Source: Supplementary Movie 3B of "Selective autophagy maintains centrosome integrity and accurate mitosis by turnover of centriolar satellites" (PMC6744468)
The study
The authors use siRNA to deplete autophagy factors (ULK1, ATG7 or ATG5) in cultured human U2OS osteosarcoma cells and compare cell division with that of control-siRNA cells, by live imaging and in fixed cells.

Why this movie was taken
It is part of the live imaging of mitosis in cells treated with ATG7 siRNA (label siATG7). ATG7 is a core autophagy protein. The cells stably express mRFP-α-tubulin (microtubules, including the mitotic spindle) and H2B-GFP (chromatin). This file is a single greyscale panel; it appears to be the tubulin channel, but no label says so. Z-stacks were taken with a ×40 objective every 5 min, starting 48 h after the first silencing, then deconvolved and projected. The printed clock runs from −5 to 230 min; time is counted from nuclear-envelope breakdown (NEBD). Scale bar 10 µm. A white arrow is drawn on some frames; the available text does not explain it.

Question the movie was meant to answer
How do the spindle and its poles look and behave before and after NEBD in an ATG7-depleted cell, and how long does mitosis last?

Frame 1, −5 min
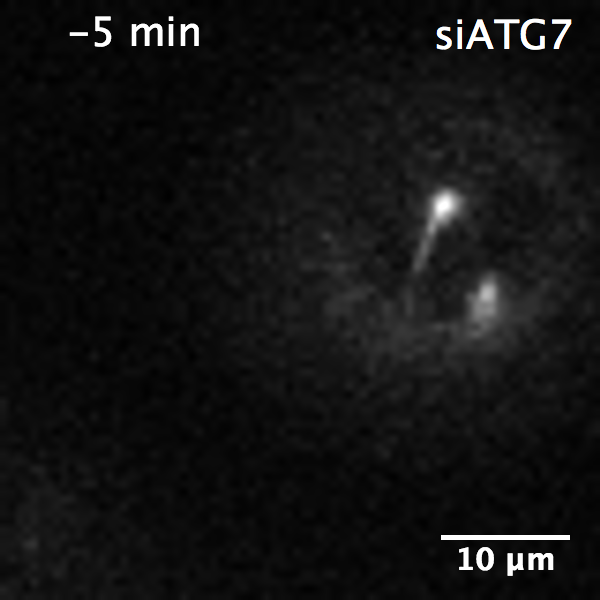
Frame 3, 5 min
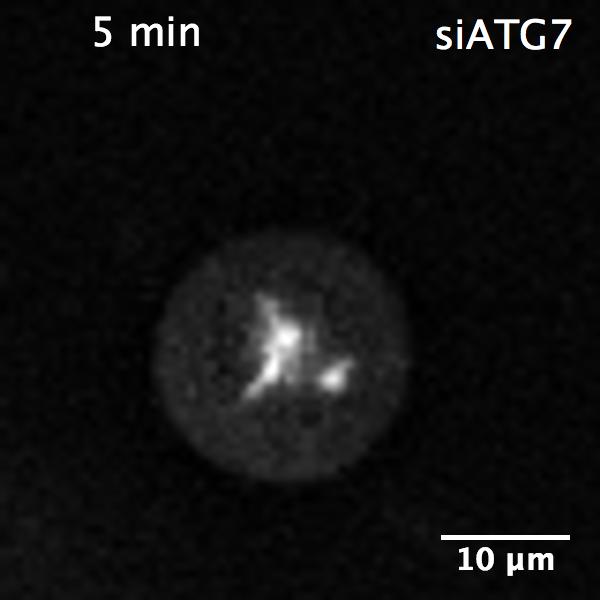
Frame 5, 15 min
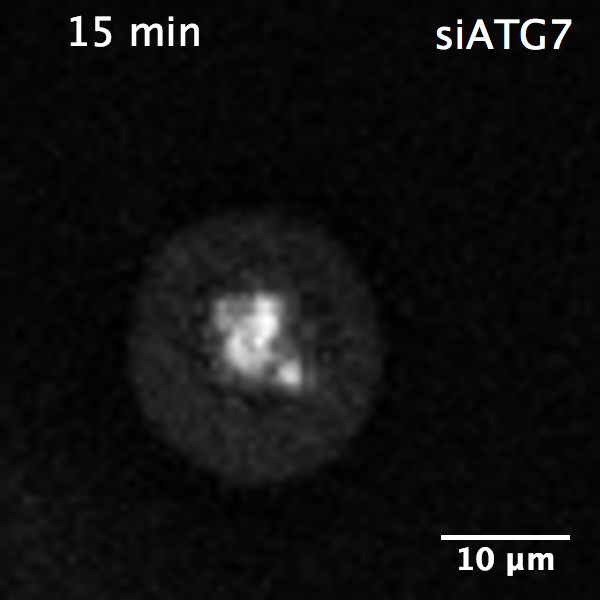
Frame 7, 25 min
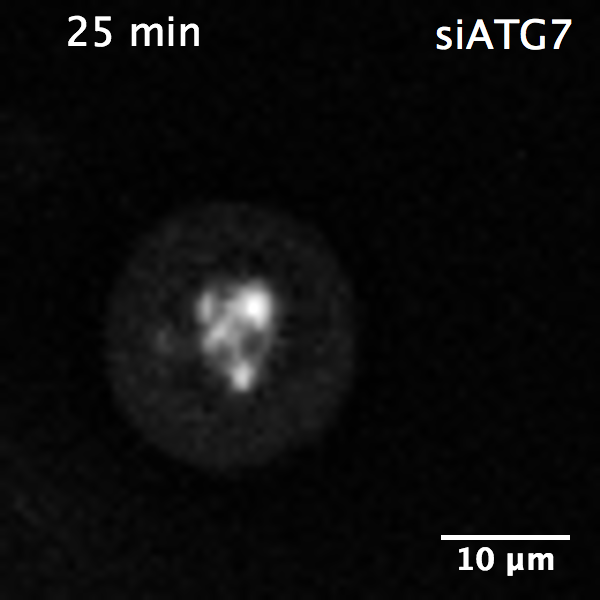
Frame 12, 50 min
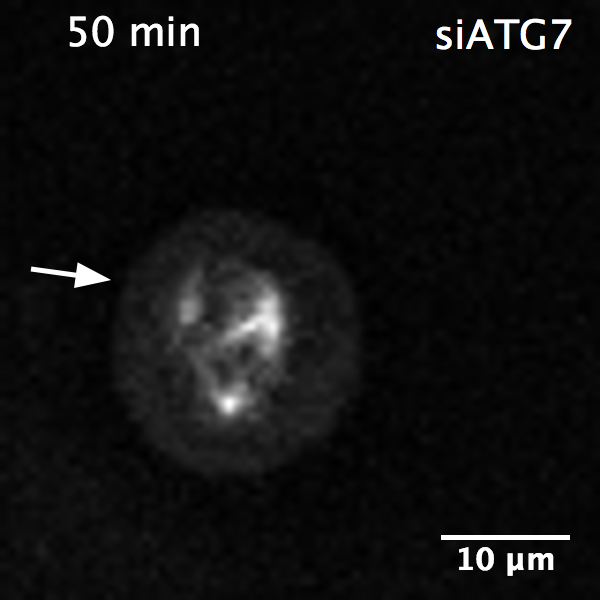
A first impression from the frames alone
A weak third organiser may be present from nuclear-envelope breakdown, about 50 min before the third pole is obvious. Seen: at 0 min a faint tubulin spot lies near the cortex, roughly 10 µm from both main sites. A faint spur (20 min), a separate patch (25 min) and a faint arc (35 min) then appear on the same side of the growing spindle, and the third site stands apart there at 50 min. Inference: these could be one weak organiser that is drawn in and later released, rather than a pole that first splits off during mitosis. This matters because a site present at breakdown would point to a defect made before mitosis, not a result of the delay. Caveats: frames are 5 min apart, the cell moves as it rounds, and the spot could be a remnant of the interphase array.

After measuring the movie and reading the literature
Early third spindle pole: seen by 20 minutes
In one dividing human cell lacking ATG7, a tubulin patch stands where the third spindle pole will be in several frames from 20 minutes after breakdown of the nuclear envelope, but a fainter spot seen at breakdown cannot be followed to it and is no stronger than specks in one normal control cell.

This is one ATG7-depleted cell that goes from two tubulin foci to a lasting three-pole spindle. The first reader proposed that a weak third organiser was already there at nuclear-envelope breakdown.

What fails comes first. The spot at 0 min cannot be followed: in 3 of 3 frames from 5 to 15 min there is no such spot in the open cytoplasm on that side, although planted copies are found in more than 90% of trials. It has dispersed or lies inside the bright central mass, about a quarter of the cell, where nothing can be tested. Nor is it peculiar to the depleted cell: the one control cell, which divides with two poles, has a speck of equal size, strength and isolation 5 min before its own zero. Two of the reader's own refuting conditions are thus met as far as these movies reach. The third, a centrosome marker, was never imaged.

The spot itself is real: about 1 µm wide, z 5-7, 10-11 µm from both poles, with about 15% of a pole's tubulin. It is not truly cortical but lies 0.6 µm outside the chromatin. Five minutes earlier a patchy arc of tubulin lines the same side of the nucleus, and one weaker focus in it falls within 0.6 µm after alignment, closer than chance (0.013-0.043). That fits a remnant of the perinuclear array, but it would also fit a persisting organiser. Also against my reading, the control's tested specks are only about half as strong at its 0-min frame.

The later part holds better. Patches appear in 5 of 7 frames from 20 to 50 min. Those at 20-35 min lie 5-7 µm to one side of mid-spindle, where the third pole stands at 50-65 min. The site may therefore form by 20-30 min, before the authors' arrow at 50 min. Against this, no separate patch is seen at 40 or 45 min, the patch jumps 4 µm between 25 and 30 min, and it sometimes overlaps chromatin, so chromosome-associated fibres remain possible.

Early timing agrees with the paper, which says poles fragment rapidly after breakdown and prints this cell at 30 min in Fig. 1b. Its prophase count finds more than two γ-tubulin foci in only a few per cent of ATG7-depleted cells. The nearest other work opened shows a supernumerary pole at 36 min after CENP-W depletion.

Verdict: real spot; later patches plausibly the early third pole; continuity and cause untested. It concerns one cell only.

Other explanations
1. One weak organiser present at breakdown, drawn in by 5 min and released at 20 min (first reader), about 13%. For: same side; about 4-5 µm of inward travel would suffice (inferred); a nearby focus exists at −5 min. Against: no track in 3 of 3 frames; equal speck in the bipolar control cell; only about 15% of a pole's tubulin.
2. The 20-35 min patches are chromosome-associated or detached spindle fibres, and the third pole splits only near 50 min, about 22%. For: chromatin overlap at 20 and 35 min; no patch at 40-45 min; a 4 µm jump between 25 and 30 min. Against: same spindle-frame position as the later pole; at or outside the chromatin edge at 25-30 min.
3. Noise, compression or focus artefact for the 0-min spot, about 5%. Against: z 5-7 and about 1 µm wide; but it is a single frame and Movie 3A is the same recording (r=1.0), so no independent image exists.

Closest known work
PMC6744468 (source; opened): same cell; reports rapid pole fragmentation after NEBD; does not discuss the 0-min spot.
PMC4198083 (CENP-W depletion, HeLa H2B/tubulin live imaging; opened), the nearest other paper: bipolar 0-30 min, supernumerary pole at 36 min, then tripolar; over 40% of 140 mitoses gained poles against 1.3% in controls; many extra poles lack centrioles. Same sequence and time scale; different depletion; no weak precursor spot in the passages read.
PMC12121739 (Myo10/HSET; opened): PCM fragmentation giving acentriolar poles, mainly between prometaphase and metaphase. Same kind of extra pole; fixed-cell scoring in the passages read.
PMC2772020 (dynein live imaging; opened): prophase radial array and centripetal dynein foci; background only.
PMC10042829, PMC6073210, PMC317275 (abstracts only): other fragmentation or non-centrosomal microtubule routes.
Inward transport of peripheral microtubules at NEBD is recalled from memory; searches 26 and 32 did not retrieve it, so it is only a lead.
Left as new: only an unproven single-frame precursor in one cell.

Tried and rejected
Noise alone: rejected by z-scores and width, though only one frame. 'Too dim to detect' at 5-15 min: rejected for about 76% of the cell by planted spots; untestable inside the mass. Uniqueness of the spot: rejected, equal specks in the control at −5 min and, nearer its poles, at −10 min (its scale bar was not detected by the script, so the main movie's scale was used). Movie 3A as an independent check: rejected, same recording. The local-background detector also picks up spindle edges, what look like codec grid lines and bright rims, so patch z-scores are taken from a check. siULK1 Movie 2B: noisier, with pole-adjacent material at 0 min; a faint distant spot could be missed. Chance-match test is post hoc and does not separate remnant from persisting organiser.

